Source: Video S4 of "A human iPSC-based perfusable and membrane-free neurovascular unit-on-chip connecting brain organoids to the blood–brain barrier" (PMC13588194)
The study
The authors build a microfluidic chip in which an open-top chamber holding a slice of human iPSC-derived brain organoid adjoins a channel for blood–brain barrier cells. A narrow strip of collagen I hydrogel, held by a capillary pressure barrier, separates the two without a membrane.

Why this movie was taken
It is one of a set in which cortical organoid slices are cultured with iPSC-derived endothelial cells, brain pericytes, or both. This one is believed to be with pericytes only, no endothelial cells; in the general protocol pericytes are embedded in the hydrogel. Before slicing, organoids received an AAV driving eGFP from the human GFAP promoter, so green reports transduced GFAP-expressing cells (astrocytes); not every astrocyte is labelled. Greyscale is transmitted light. Single panel, live imaging over about 90 h, 47 frames (about 2 h apart if evenly spaced). Scale bar 500 µm.

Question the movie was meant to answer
How do the organoid slice and its GFP-positive cells behave over time in this co-culture, in position, shape and green signal?

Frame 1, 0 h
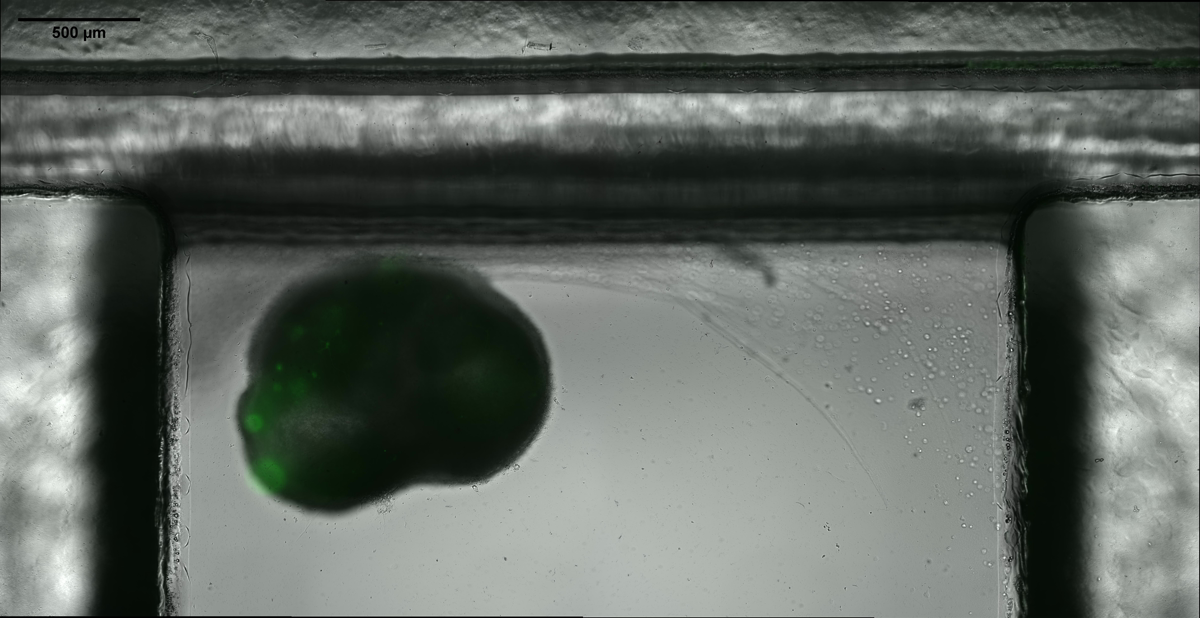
The system is a slice of human cortical organoid, holding neurons, progenitors and astrocytes, kept alive in an open chamber beside a collagen I strip with no membrane between them. In brain, pericytes sit in the vessel wall's basement membrane and astrocyte endfeet contact that wall, and the two cell types signal to each other. Here, probably without endothelium, the experiment can ask whether neural tissue and GFAP-expressing astrocytes attach, spread or migrate toward pericyte-bearing matrix.

At the start the slice is compact and lobed, about 1.3 mm long, lying just short of the collagen side. Most of its margin is smooth, but a small tuft of cells already protrudes near the notch and a few thin, straight processes reach out beneath one lobe, so attachment to the floor has probably begun before filming. The tissue is thick enough to block most transmitted light, and this also hides deep fluorescence. GFAP-driven eGFP marks a few discrete cells and two broader, blurred patches, mostly in one lobe on the flank facing the chamber's side wall, with a fainter diffuse signal in the other lobe. These are probably transduced astrocytes near the surface, a minority sample; radial glia and neural progenitors also express GFAP (PMC11660530).

Small round bodies lie scattered at the far side of the chamber, beyond a curved line that may be a gel edge. They are probably freshly embedded pericytes that have not yet spread, though nothing labels them.

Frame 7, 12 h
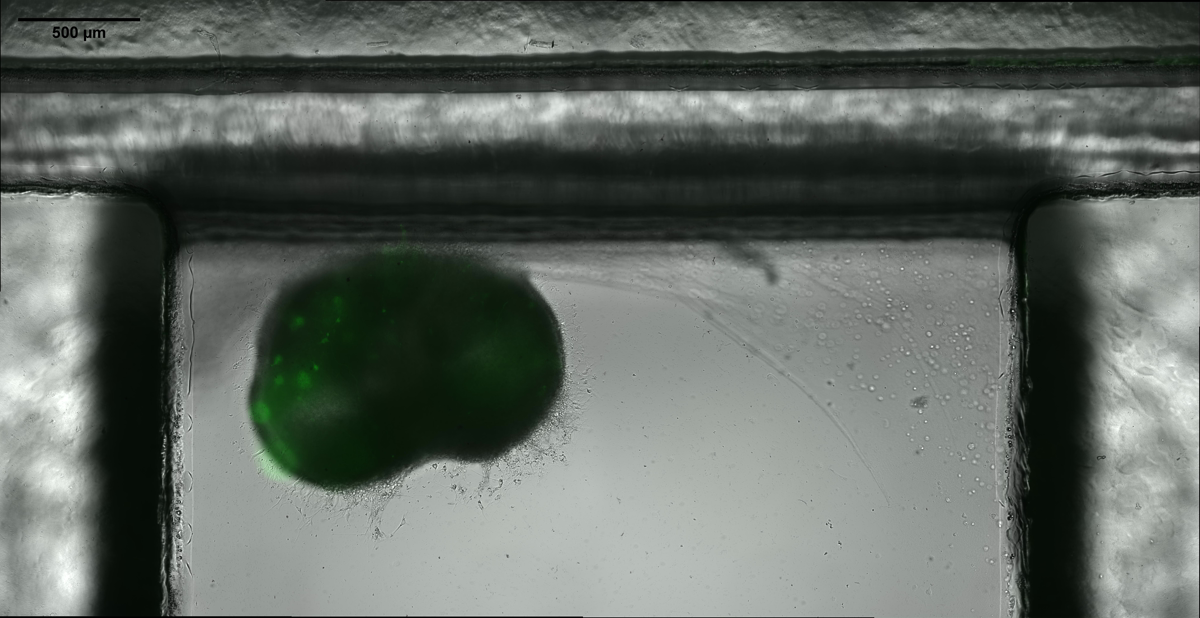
The slice is now anchoring to the chamber floor and sending out many more cells. The small tuft near the notch grows into a fan within hours, and by 12 h ragged, branched outgrowth lines much of the open-chamber margin, reaching about 200 µm. This speed fits actin-driven crawling by progenitors, glia or mesenchymal-like cells from the cut surface, perhaps with neurites. The outgrowth has no clear GFAP-eGFP, which does not exclude unlabelled astrocytes.

The slice body changes unevenly. Its open-chamber edge recedes 80-90 µm toward the gel and the gel-facing edge of the GFAP-rich lobe advances much less, as expected from tissue contractility. The other lobe's shoulder instead spreads along the gel side by about 75 µm, so adhesion there is already pulling tissue outward. Part of the outgrowth's length reflects the retreat of the open-chamber edge.

GFAP-positive cells are carried about 25-35 µm toward the gel with the tissue, and become brighter and sharper through reporter accumulation or better focus as the tissue settles. At the gel-facing edge a thin labelled process appears at about 6 h and reaches roughly 95 µm beyond the tissue by 12 h, near 15 µm/h, as a growing astrocyte process would.

The distant round bodies remain unspread, weakening my identification of them as pericytes.

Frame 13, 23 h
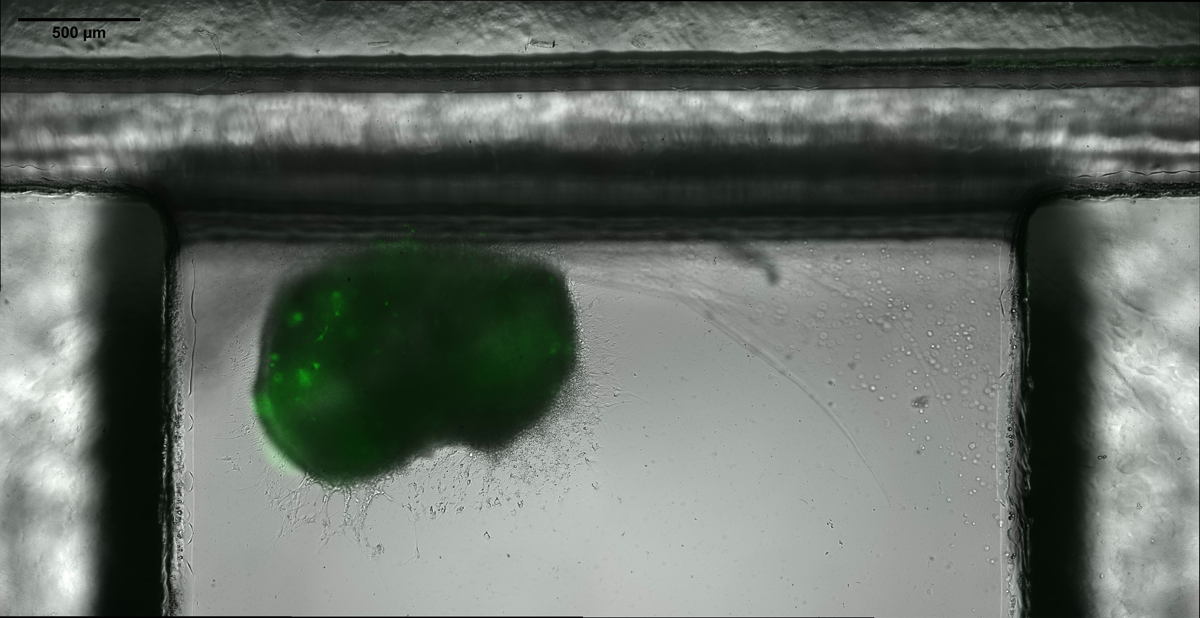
The slice has moved from anchoring to steady spreading, sending cells out over more of its margin. The fringe advances roughly 100 µm further into the open chamber, widens around the flank of the other lobe, which carries only diffuse eGFP and a few labelled spots, and now appears along part of the gel-facing edge, so outgrowth is not directed only toward or away from the collagen side.

Two patterns separate. The GFAP-rich lobe extends thick, tapering, branched cords, probably cells migrating in chains or bundled neurites under tension. Near the notch, mostly separate small cells disperse, suggesting individual crawling. Neither shows clear GFAP-eGFP.

The body's retreat from the open chamber slows, while the other lobe's shoulder squares off and extends a further 80 µm or so along the gel edge, as adhesion and spreading would do.

Labelled astrocytes in the GFAP-rich lobe drift only some 10-20 µm and brighten modestly. The labelled process at the gel boundary stops advancing at about 14 h and then bends over into a hook, so an astrocyte process there changes shape without growing farther; contact with pericytes cannot be seen.

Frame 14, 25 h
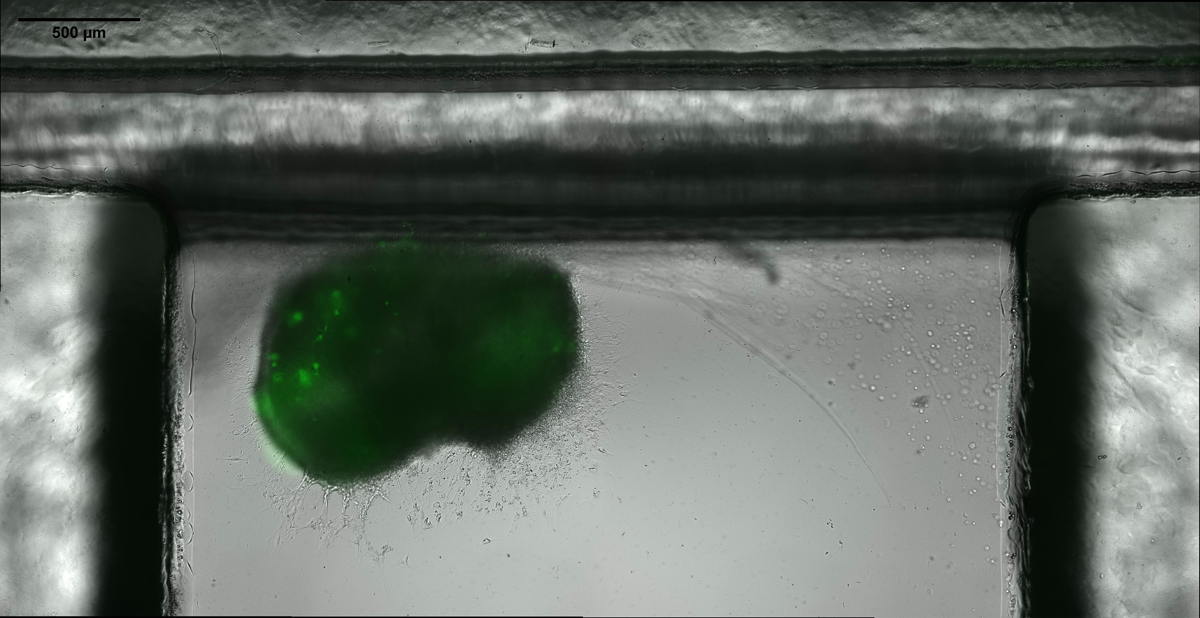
The astrocytes are probably remodelling their fine processes while their cell bodies stay put, much as astrocytes in other cultures extend and retract branches over hours. In the GFAP-rich lobe, one eGFP-positive cell that was already forked at 23 h keeps nearly the same position and its branches read slightly more clearly, and a small neighbour shows a short tail. Small focus changes could account for part of this.

At the gel boundary the hooked, labelled process now reads as a thin, curved, beaded filament rising from a labelled patch at the tissue edge. It has not lengthened, so there is no steady growth into the collagen, and what it touches remains unknown.

The slice body and its fringe, which has no clear eGFP, change little in these two hours, as expected for slow spreading.

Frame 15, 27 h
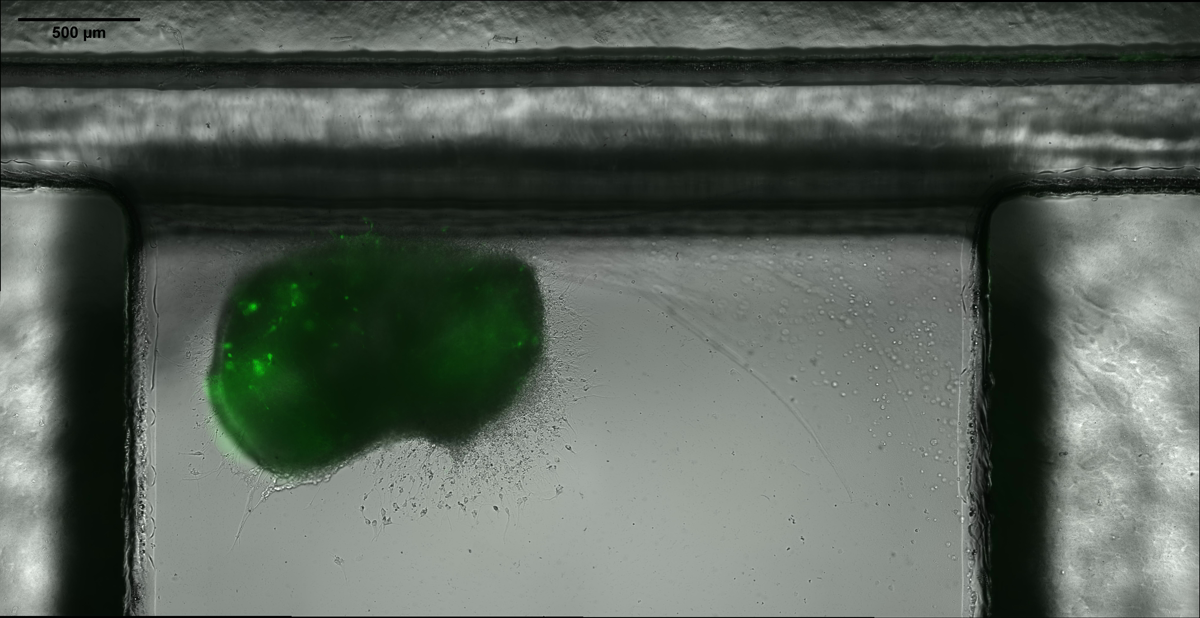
The outgrowth beneath the GFAP-rich lobe has lost its grip on the floor, ending its spread there. Its branched cords have collapsed into a rope-like band against the tissue, leaving one thin, stretched strand. Adherent cells under actomyosin tension would recoil this way once their adhesions fail. Toward the notch, the dispersed cells keep their places on the floor but look compact and dark, which may be partial rounding or the altered illumination. The other lobe's flank keeps advancing.

The chamber also jumped about 160 µm sideways in the field, illumination changed, and a loose strand and a clump of debris vanished from the chamber. Together these point to handling, probably a medium change, so fluid shear is the likeliest trigger, acting on cords already under tension; cell stress remains possible.

Relative to the chamber wall, the GFAP-rich lobe moved some 35-40 µm toward its outer flank, where fine processes remain attached. Uneven loss of anchorage could explain this.

Labelled astrocytes largely keep their arrangement within the tissue, and the gel-boundary filament survives. Their brighter look cannot be read as reporter increase across this break, because the imaging settings or focus changed too.

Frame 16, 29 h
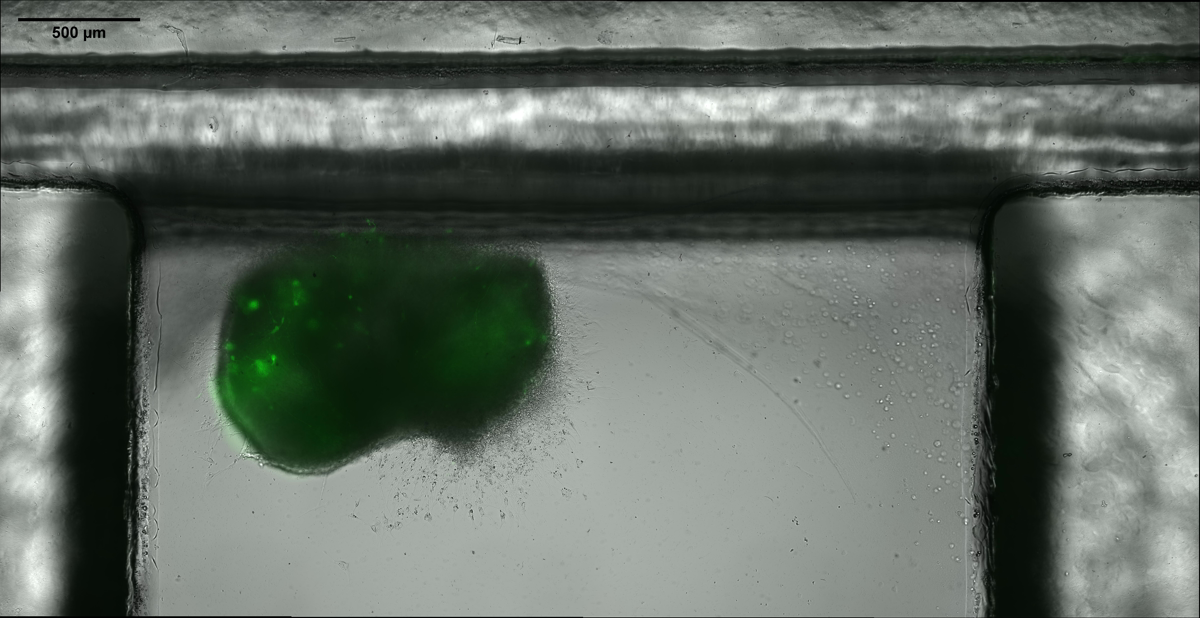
The slice is now held unevenly: the GFAP-rich lobe has lost almost all the floor anchors along its open-chamber margin, while the other lobe keeps its hold. The rope-like band and last stretched strand beneath the GFAP-rich lobe are gone, leaving a smooth margin that sits about 25 µm nearer the gel relative to the chamber. Tissue contractility and surface tension would round up a released lobe like this; whether the cords were pulled back in or washed away cannot be told.

Around the other lobe and notch, cells remain scattered, some finer and more radially drawn out than at 27 h. They are probably beginning to re-spread, so the detachment was not a general collapse. This lobe's flank and a labelled cell near it move outward by 15-20 µm, consistent with maintained traction.

On the GFAP-rich lobe's outer flank, a faint eGFP-positive streak lies about 50 µm outside the tissue among the processes still attached there, so some labelled cell or process has probably already left the slice. The gel-boundary filament keeps its place relative to the chamber while some labelled astrocytes shift slightly; its shape is tighter, so it is not rigidly held. Overall eGFP changes little.

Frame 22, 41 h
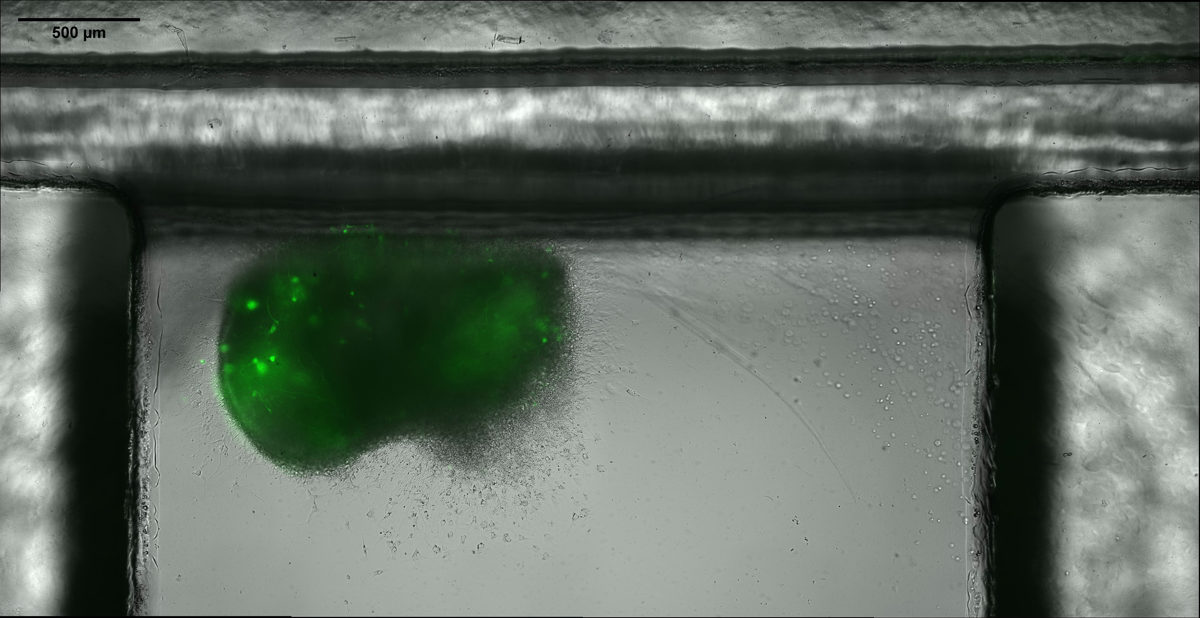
The slice is now spreading from its still-anchored lobe, and GFAP-expressing cells have begun to leave the other one. On the GFAP-rich lobe's outer flank, a small bright eGFP-positive cell crosses the tissue edge at about 33-35 h and by 41 h sits some 70 µm outside it, having moved about 10 µm/h, a speed that suits crawling. Beside it, a thin labelled process now joins the margin to a forked tip about 120 µm out, resembling a large growth cone. The lobe body itself barely moves.

The anchored lobe's flank advances steadily by about 60-70 µm, and a dense skirt of cells thickens around it. Farther out, the scattered cells look larger and more separate, and reach roughly 100 µm deeper into the chamber. This supports recovery after the detachment, probably by renewed adhesion and crawling, with proliferation possible.

A labelled cell near that flank moves outward with the tissue, and other GFAP-eGFP spots emerge close to the margin; the spreading tissue may carry them, or flattening may expose deeper cells. In the GFAP-rich lobe, fine labelled processes become clearer around stationary cell bodies, through reporter build-up, growth or focus.

At the gel boundary the filament changes from an upright loop to a strand lying along the edge, with a bright spot at one end, so this process bends or grows along the interface without clearly entering the collagen.

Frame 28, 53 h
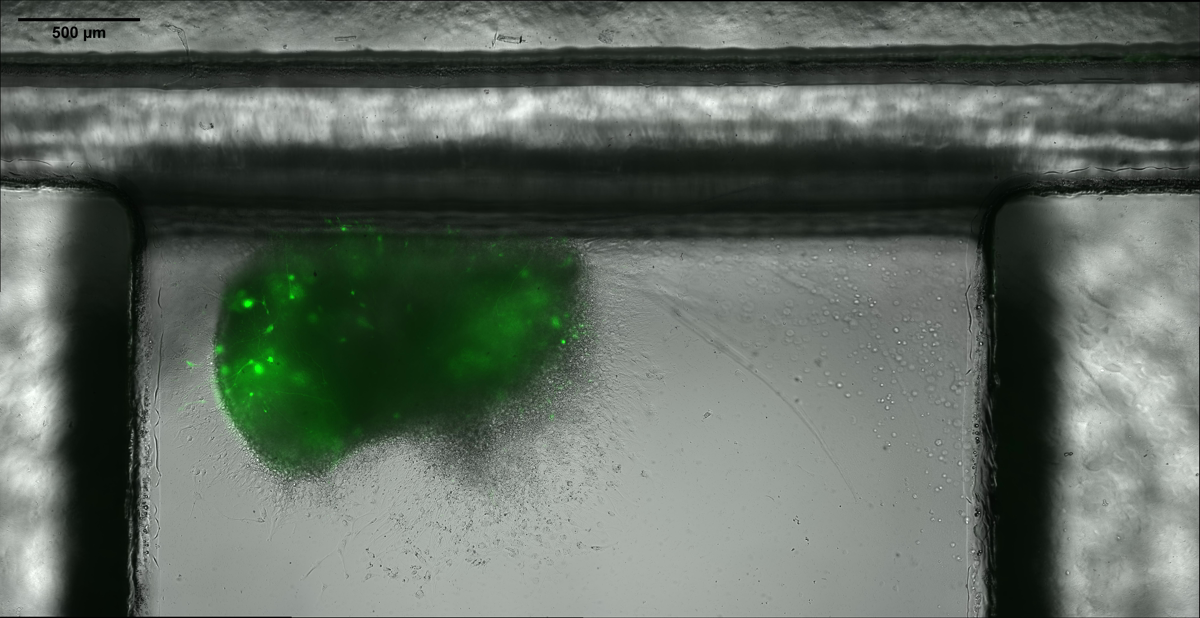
The slice is spreading again from both lobes, and labelled cells go on extending outside it. The GFAP-rich lobe regrows a short granular fringe along the margin left bare after detachment, so it has probably regained floor adhesion. On its outer flank, the small eGFP-positive cell that left the tissue moves about 50-60 µm farther away, mostly by 47 h, then slows and takes on a branched shape, which fits a crawling cell settling and extending processes. Near it the long labelled process stays joined to the margin and gains a second arm that ends in a brighter tip, so process growth and cell migration proceed side by side on the floor.

The other lobe's flank advances steadily by about 40-60 µm, and its labelled margin cells keep pace, moving 50-100 µm, farthest at the outside, which favours transport with the spreading tissue plus some migration of their own. Cells without clear eGFP still dominate the skirt, with the scattered ones reaching over 100 µm deeper.

At the gel boundary, the bright spot stays put while thin processes extend to either side along the interface. My "filament" is therefore better read as a branched astrocyte with a cell body, exploring the edge without clear invasion.

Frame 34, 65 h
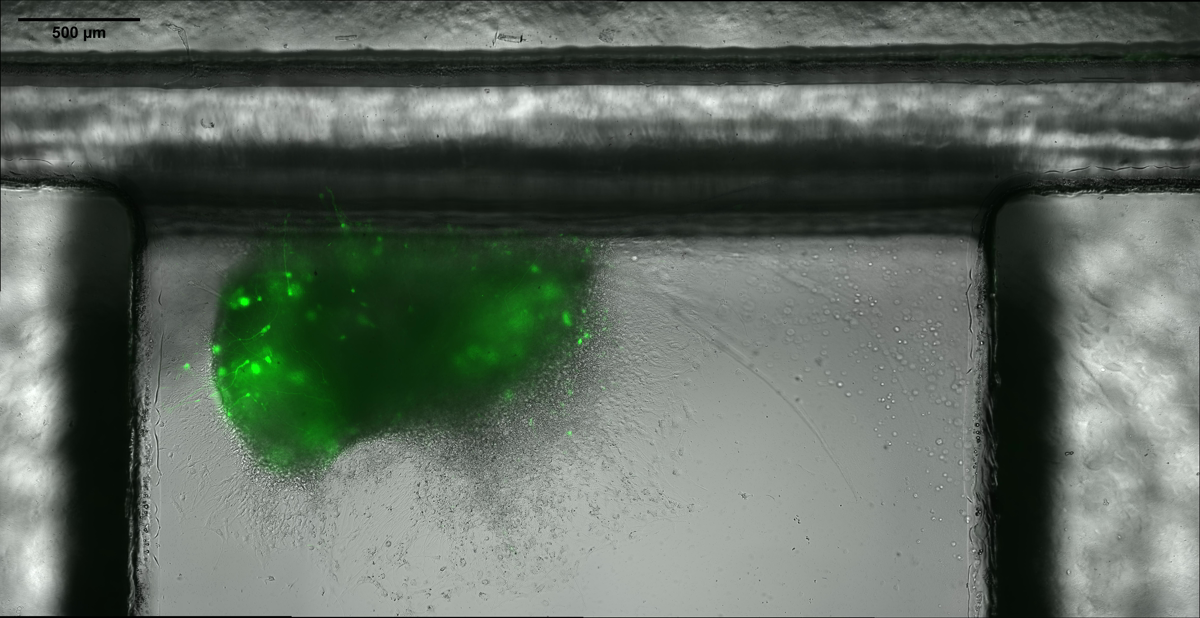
Labelled astrocytes now extend long processes outward on both the gel side and the chamber floor. From the stationary cell body at the gel boundary, a thin process turns away from the slice and grows to about 150-170 µm, mostly between 55 and 61 h, then nearly stalls; this is well beyond the roughly 95 µm first reached there at 12 h. Growth near 20 µm/h followed by a pause suits a cytoskeleton-driven process exploring matrix. A second astrocyte's long, straight process also becomes visible across the same edge. Entry into collagen, pericyte contact and attraction by pericyte signals remain unproven.

On the GFAP-rich lobe's outer flank, the labelled process still joined to the margin pushes its tip about 80 µm farther across the floor and ends in a small fan, so such growth needs no gel. The small labelled cell beside it becomes more compact, keeps fine branches and barely moves.

On the anchored lobe's flank, tissue advances about 30-50 µm, while eGFP-positive cells farther out in the skirt move steadily outward by about 100 µm. That difference favours active migration over passive transport alone. The fringe without clear eGFP keeps extending from both lobes, with radial streaks under the GFAP-rich lobe showing firm re-adhesion.

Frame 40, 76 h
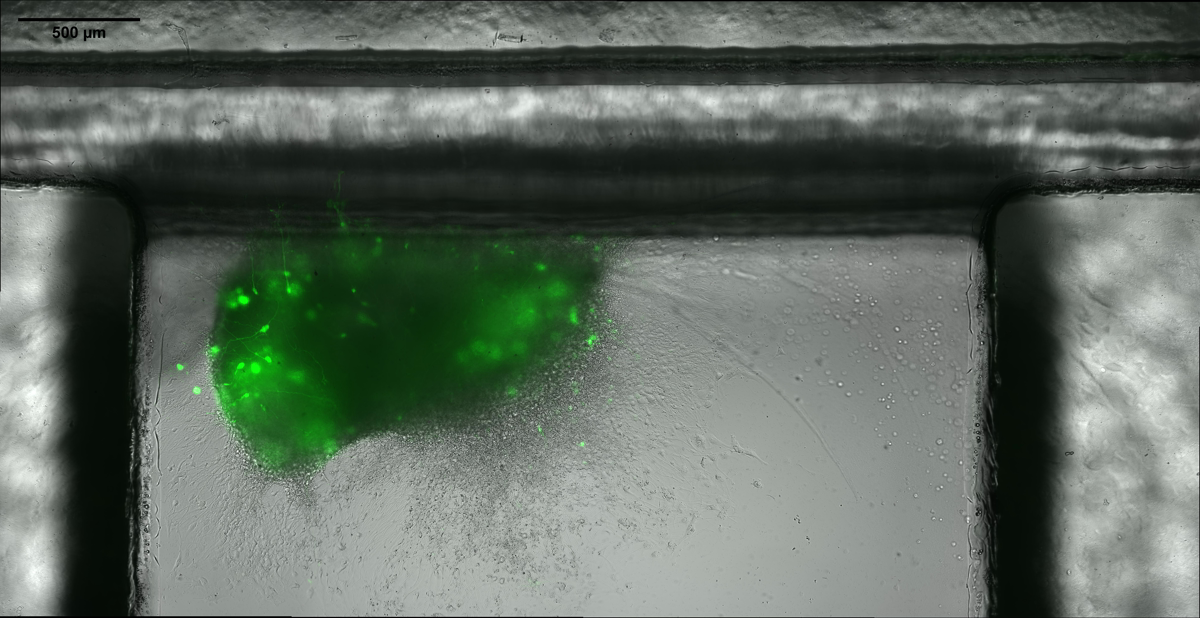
Labelled astrocytes keep exploring the gel side, now mainly by reorienting and branching. The boundary cell's body stays put while its long process swings more upright and reaches about 220-250 µm by 70-72 h, then stalls; a looped side branch appears near its base. The neighbouring astrocyte's straight process also persists and forms fine terminal branches beyond the tissue edge. Repeated extension, branching and pausing fits cytoskeletal exploration of matrix, but pericyte contact remains unproven.

Outside the GFAP-rich lobe, the long labelled process reaches the chamber wall by about 67 h, some 215 µm from the tissue margin, and its tip brightens. Between 70 and 72 h the process disappears and a compact, bright, round body lies about 90 µm closer to the slice, reaching about 150 µm back by 76 h. Most likely a cell that was spread thinly along this process rounded up and drew itself in; a cell body moving out along the process or preparing to divide is also possible.

The anchored lobe's flank now advances only about 15-40 µm. Labelled cells near the margin move 25-45 µm, while those farthest out in the skirt move 70-90 µm, so the sheet is led by its outer cells as the tissue edge slows. Most astrocytes within the slice hold position.

